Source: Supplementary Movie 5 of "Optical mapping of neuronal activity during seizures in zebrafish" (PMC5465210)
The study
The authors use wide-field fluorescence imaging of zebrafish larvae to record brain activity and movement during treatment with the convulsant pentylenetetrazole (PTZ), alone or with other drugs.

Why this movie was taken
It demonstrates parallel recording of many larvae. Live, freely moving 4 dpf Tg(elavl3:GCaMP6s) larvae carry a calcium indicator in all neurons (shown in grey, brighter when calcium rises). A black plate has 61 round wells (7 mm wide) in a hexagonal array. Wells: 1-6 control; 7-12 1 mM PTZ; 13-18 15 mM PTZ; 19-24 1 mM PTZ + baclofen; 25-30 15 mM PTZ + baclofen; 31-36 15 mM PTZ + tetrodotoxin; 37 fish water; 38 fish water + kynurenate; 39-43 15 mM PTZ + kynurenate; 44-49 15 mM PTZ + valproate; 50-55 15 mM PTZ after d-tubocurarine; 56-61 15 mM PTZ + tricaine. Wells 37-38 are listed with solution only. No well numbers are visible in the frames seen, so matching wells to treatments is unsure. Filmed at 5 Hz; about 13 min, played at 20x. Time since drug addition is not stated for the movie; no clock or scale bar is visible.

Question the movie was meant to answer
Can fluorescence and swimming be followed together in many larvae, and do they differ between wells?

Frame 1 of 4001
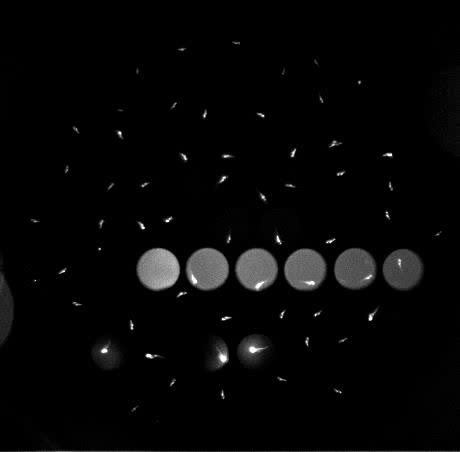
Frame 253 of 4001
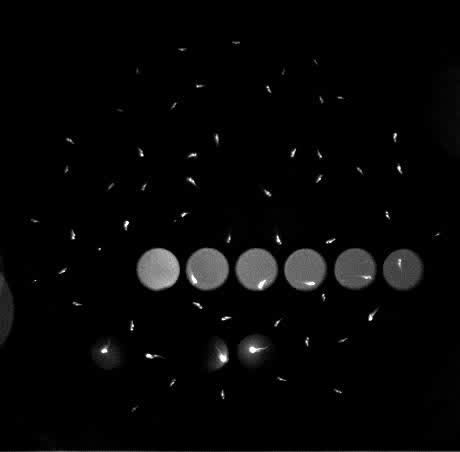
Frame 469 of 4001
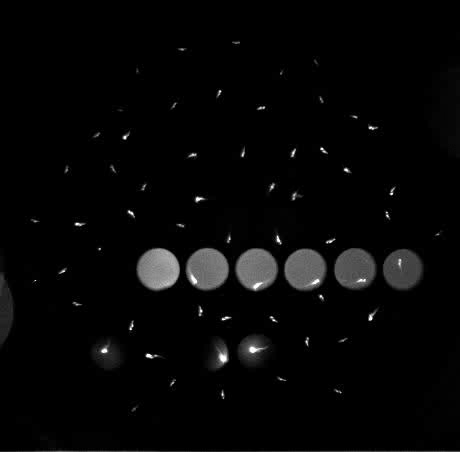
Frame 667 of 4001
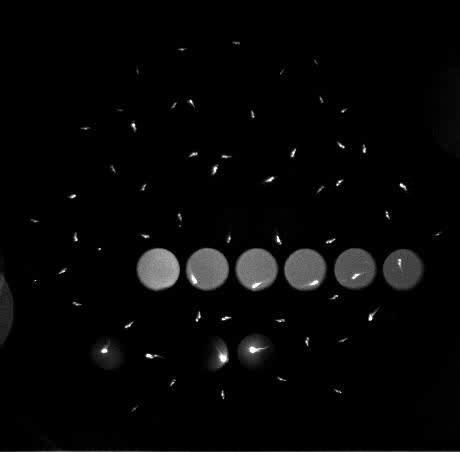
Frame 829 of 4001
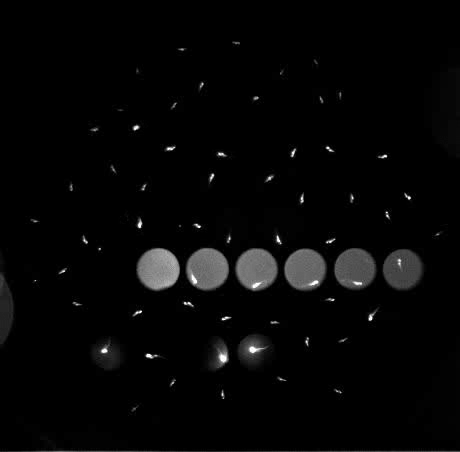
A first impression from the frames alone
Steady, intense GCaMP glow for about 800 s without flashes in three paralysed larvae. Seen: three larvae stay far brighter than their three presumed curarised row-mates in every frame, and the notes found no rise above about 5% in any of the six. Known from other work in the notes: curarised PTZ larvae show discrete discharges that fade. Inference: the state could be unbroken firing, depolarisation block or calcium overload, failing tissue, saturation hiding flashes, or simply higher transgene dosage or autofluorescence. The split within one treatment is unexplained.

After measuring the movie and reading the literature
Steadily glowing paralysed larvae are probably dying
Five of six fish larvae given a paralysing drug and a convulsant glow steadily without any detectable flash, which fits the paper's own statement that this drug often killed larvae better than it fits a continuous seizure; the water around three of them glows too, but a clearly spreading halo is seen in only one.

What cannot be tested comes first: the movie has no heartbeat, viability dye or pre-drug frame, so death of any particular larva is inferred.

The glow is real, but its grouping was wrong. Printed numbers in Fig. 6a put the curarised, PTZ-treated larvae in wells 50-55; the reader's sixth row-mate had tricaine. Five of six curarised larvae exceed the median of all 47 comparison wells; well 55 does not. Wells 50 and 52 exceed the brightest moments of seizing larvae only modestly. The supposed half-and-half split is really five bright larvae, three of them with glowing water.

Five heads are clipped, so I measured unsaturated pixels. The largest rise was 2.9% in wells 50-54 and 5.3% in 55, while the same measure caught 11% events in a TTX and a valproate larva. In tails alone, wells 50 and 51 reached 18.6% and 13.3%, but these excursions did not match the head and look like noise. Small tail events there are not excluded. None of the six shows the roughly doubling flashes of curarised PTZ larvae in Fig. S2c.

Movie 8 (curarine) and Movie 1 (PTZ) show peaks that fall back to baseline. Neither is a plate assay an hour into treatment. The authors write that d-tubocurarine often killed the larvae. I therefore favour dying or dead tissue, at about 70%, over unbroken seizure. Depolarisation block before death cannot be separated.

The halo is less certain. Water is dark around wells 50 and 52 and around 13 swimmers with clipped heads, yet bright around well 51 with a similar clipped area. In well 54 the outer-to-inner ratio rises by over 10% in six of eight sectors, as leaking fluorophore would do. In wells 51 and 53 only two and one of five sectors do so, some fall, and total light does not rise in two of three wells. Diffusion fits disagreed. Leakage is about even with scatter.

The source pictures the glow and names death, but does not join them. Its Fig. 6b gives this group the lowest bar; running-baseline subtraction would erase a constant glow. The nearest work outside it finds GCaMP-filled neurons in dying mouse slices that drop out of seizures. Against a general rule, electrically killed larvae end with signals ceasing, and larvae rinsed after the same dose survived. This is largely an explained toxic effect, worth a viability stain and little more.

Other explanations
1. Unbroken firing or depolarisation block in living brain, about 10-15%. For: sustained calcium would look steady. Against: 2 of 2 curarised recordings seen (Movie 8, Fig. S2c) flash discretely, though both earlier than an hour or at unstated time; authors report deaths. Block on the way to death cannot be separated.

2. Clipping hides flashes, about 5%. For: 5-17 clipped pixels in 5 of 6. Against: unsaturated pixels show no PTZ-sized flash. Small flashes in the tails of 50 and 51 are not excluded.

3. Higher transgene dosage or autofluorescence, about 10-15%. For: no pre-drug frames. Against: 5 of 6 in one treatment top all 47 comparison medians.

4. Scatter or reflection makes the halo, about 45%. For: the two brightest larvae have the strongest halos; spreading is unclear in 2 of 3; total light tracks the larva. Against: 54's opposite centre and rim changes; dark water round similarly clipped heads.

5. Drug fluorescence filling the wells, about 3%. For: kynurenate does so. Against: water is dark in 50, 52, 55.

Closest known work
Nearest: PMC5465210, the source (opened): same larvae, deaths stated, glow pictured. Left as new: linking the glow to death, and the possible leakage.

PMC11232372 (opened passages): mouse slices; GCaMP6s-filled neurons accompany cell death and take no part in seizures. Same kind of bright, unresponsive indicator; differs in species, cause, cellular resolution and use of propidium iodide.

PMC11790490 (opened passages): electrically killed 4 dpf GCaMP6f larvae show calcium waves, then all signals cease. This speaks partly against a lasting glow as the general sign of death.

PMC3828195 (opened passages): larvae in 2 mM d-tubocurarine for 10 min, rinsed, survived over an hour; shows this dose need not kill. The source Methods mention no rinse.

PMC3720247 (abstract only): worm death fluorescence, different fluorophore.

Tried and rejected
Diffusion constant: rejected, inconsistent fits. 'Three spreading halos': narrowed to one of three after the sector test. Tail-only flash test in 50 and 51: too noisy for small events. Outermost annuli of 51 and 53: compression floor. A check's labels TTX31-34 are misnumbered (its TTX33 is well 32); a check uses the printed grid. Large movement as cause: rejected, centroid SD at most 0.17 px in 50-55.

